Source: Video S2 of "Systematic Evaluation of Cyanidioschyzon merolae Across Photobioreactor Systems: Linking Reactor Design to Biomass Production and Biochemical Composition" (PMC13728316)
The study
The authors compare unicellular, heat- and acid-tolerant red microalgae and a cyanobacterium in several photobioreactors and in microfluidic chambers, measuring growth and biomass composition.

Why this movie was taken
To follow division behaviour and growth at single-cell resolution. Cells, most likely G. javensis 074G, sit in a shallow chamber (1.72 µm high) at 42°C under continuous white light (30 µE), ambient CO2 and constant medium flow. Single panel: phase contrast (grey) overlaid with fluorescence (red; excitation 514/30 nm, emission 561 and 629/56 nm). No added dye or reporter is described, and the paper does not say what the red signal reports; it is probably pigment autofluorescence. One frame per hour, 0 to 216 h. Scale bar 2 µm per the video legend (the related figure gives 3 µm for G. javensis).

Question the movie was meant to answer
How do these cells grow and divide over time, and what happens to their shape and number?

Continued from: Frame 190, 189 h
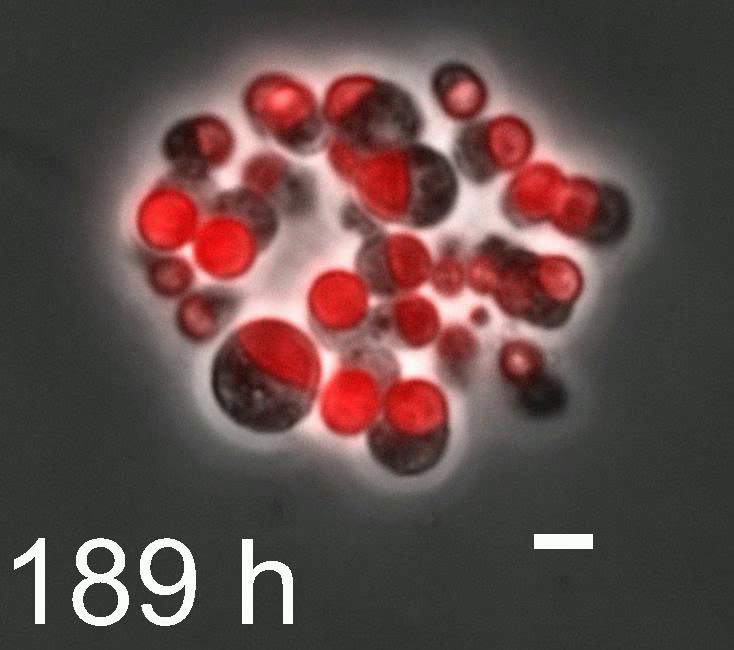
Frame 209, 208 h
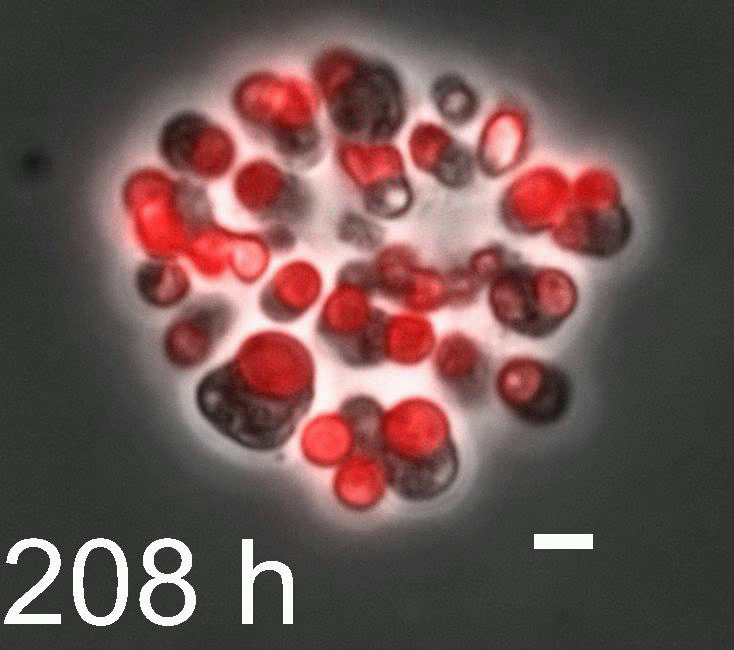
The colony launches its most synchronous burst of division so far, while one cell dies. After a quiet spell to about 198 h, some eight cells split their plastids between 200 and 205 h, including the left pair, two central cells, the lower-centre cell and the big cell below the top one. Several of these were born around 143–158 h, so similar cycle lengths could explain the burst without a shared cue.

The big upper-centre cell still has one plastid at 203 h, holds two inside one round body by 205 h and is apparently two separate daughters at 208 h. The bright central cell frees a daughter with its own cap at 206 h, about 2 h after its plastids became distinct, and its other daughter now lies against the neighbouring central cell, their pale bodies overlapping. The lower-centre plastids still seem to share a body.

A small upper-right cell loses its fluorescence abruptly between 202 and 203 h, probably by lysis. Its neighbour, just after plastid division, becomes a pale-centred oval from 205–206 h but stays fluorescent. As other newborns look bright and pale just after separation, it is more likely turned or parted from a sister than dead. The left daughters also brighten and stretch, probably as they shift. The large lower-left cell deforms, as it did reversibly near 195 h, but keeps one plastid.

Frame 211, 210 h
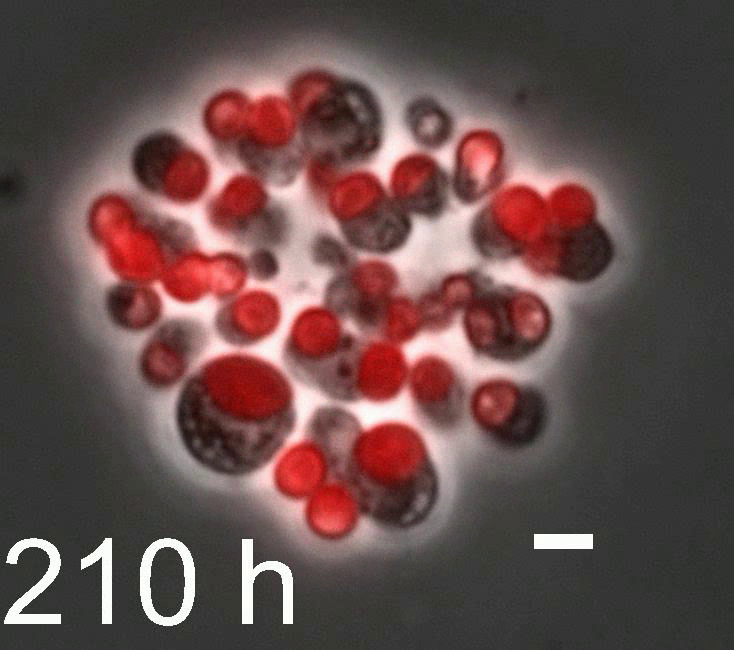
The colony spends these 2 h mostly on recovery and reshaping, with one plastid division resolving and no clear new cytokinesis. In the upper-left cell, the broad two-lobed plastid of 208 h becomes two discs above an apparently shared body, so its cytoplasm should still have to divide.

The recently separated upper-centre daughters regain compact plastid-and-cap shapes. One had an angular plastid and a small, pale-centred cap at 208 h; by 210 h the plastid is oval and the cap broad and granular. This is too fast for growth, so rounding or turning is likelier, and a dim plastid left beside it suggests overlap caused part of the angular look.

The oval cell still has a pale centre but is darker at one end, where its cap probably lies, and it remains fluorescent, so it is probably alive and tilted. In the centre, pale bodies bridge two plastids that belong to different cells, one a daughter born at 206 h and the other its undivided neighbour; they probably overlap, and two dark granules there may be storage vacuoles. The large lower-left cell rounds up again and its plastid broadens, but shows no furrow.

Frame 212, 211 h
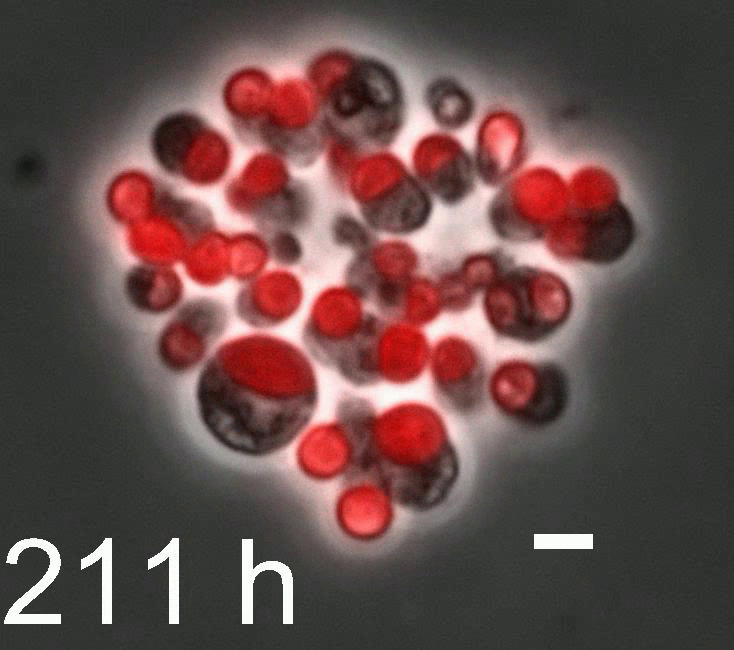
Cytokinesis is catching up with the recent burst of plastid division, and one pair appears to part within this hour. In the lower-centre cell, the plastids touched beside one pale body at 210 h. By 211 h the outer plastid has jumped clear of its sister, and pigment-free material extends between them. Abscission probably freed that daughter to swing outward, though overlap hides the new boundary.

The two central neighbours stay put, and their pale bodies still overlap between the plastids with only a shallow notch. As they come from different mothers, the notch is probably just the meeting line of two cells, not a cleavage furrow. The upper-left cell's plastids move slightly apart, but its cytoplasmic division is unclear.

The upper-centre daughter becomes a compact oval with its plastid flush against its cap, as other newborns did. The oval cell beside the lysed one is still pale-centred and fluorescent. The large lower-left cell remains undivided.

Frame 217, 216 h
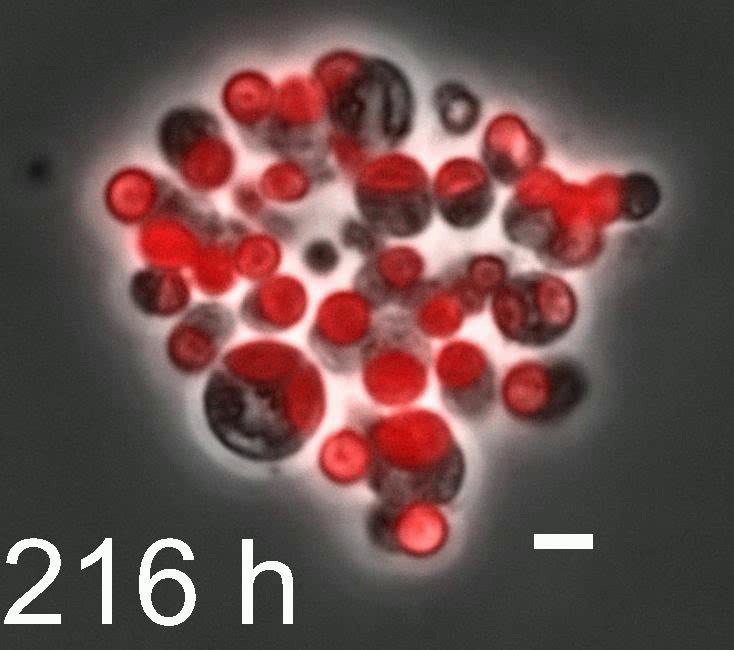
The recent divisions reach their last step, as abscission frees daughters one after another, while the long-undivided lower-left cell at last begins plastid division. In the lower-centre cell, the outer daughter swings round by 212 h and shows its own cap, confirming separation. At the right edge, a daughter's dark cap points outward from 214 h, again abruptly. In the centre, the undivided neighbour keeps its cap against the newborn's until 215 h and has turned it upward by 216 h. The upper-left plastids also move clearly apart.

The large lower-left cell's plastid is one smooth mass at 212 h, notched at 213 h, deeply constricted by 215 h and two lobes at 216 h, joined at most by a narrow bridge. The big upper-centre cell passed through the same shape before it divided, so this is probably true plastid division; its cytoplasm shows no furrow. A dark body without visible plastid drifts inward, perhaps shed cytoplasm.

In 216 h one cell has yielded roughly 35 plastids, a mean doubling of about 42 h. Repeated binary fission throughout, without a mother wall or batch release, is how *C. merolae* divides and is unlike the *Galdieria javensis* of the companion movie.

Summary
Each cell is a growth-and-division unit with one plastid, whose photosynthesis probably supplies carbon for enlargement. The founder at 0 h grew, rounded up, split its plastid at 25–26 h and became two cells by 28 h. Daughters repeated this sequence: growth, plastid division, then cytoplasmic separation. Nuclear and mitochondrial division were not visible.

The colony reached four cells by 48 h and eight by 71 h, then lost synchrony. By 108 h newborn, enlarging and dividing cells coexisted; by 189 h there were about 25 cells and by 216 h roughly 35 plastids, after a burst of some eight plastid divisions at 200–205 h. The lag from distinct plastids to separation ranged from about 2 to 10 h, after which daughters often swung apart, probably at abscission. Two cells lost fluorescence within an hour, probably by lysis (150–151 h and 202–203 h). One large cell kept a single plastid from its birth at about 62 h until 213 h, then began to pinch it. No batch release was seen, so division was by binary fission throughout.

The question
The movie answers this partly. The mode of division is clear: one cell makes two, plastid first (25–28 h, 141–154 h). Shape cycles from small, often necked newborn, to plastid-and-cap oval, to broad or round cell, to a two-lobed divider; 108 h shows most of these together. Number is clear to eight cells at 71 h, but becomes approximate as cells overlap, especially at 216 h. Mean plastid doubling is about 42 h, but faster early (two to eight cells in 43 h). Cell volume is unknown because the cells turn and may be flattened. One founder cannot represent a population.

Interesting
1. The species is most probably *C. merolae*, as captioned. The paper's *G. javensis* movie has the same 216 h clock but shows a walled sphere that grows for about 110 h and then releases some seven or eight daughters at once. Wall-less haploid *Galdieria* would not fit well either: they are tadpole-shaped between divisions and make 4 to 32 daughters by successive divisions before these detach (PMC13353863). Haploids of *Cyanidium*, *Cyanidiococcus* and *Cyanidioschyzon* look alike, so shape alone cannot separate those. Confidence: high for fission and against *G. javensis*. Test: genotyping.

2. The large lower-left cell kept growing for about 150 h before its plastid divided. In other *C. merolae* imaging, swollen cells often failed cytokinesis, possibly because they stuck to the dish (PMC8052221); here the delay came before plastid division, so a block earlier in the cell cycle or a change in ploidy is also possible. Confidence: high for delay, low for cause. Test: DNA staining, plastid-division-ring markers, longer imaging.

3. Proliferation slowed despite constant flow. The doubling time of total plastid area lengthened from about 29 h before 71 h to 47 h (71–140 h) and 89 h (140–216 h), though overlap hides some area late on; dish-grown *C. merolae* doubled in about 17 h (PMC8052221). Local CO2 limitation, shading, crowding or imaging damage could contribute. Confidence: moderate for slowing, low for cause. Test: many colonies with varied CO2, flow and fluorescence exposure, scoring cycle length and death by lineage.

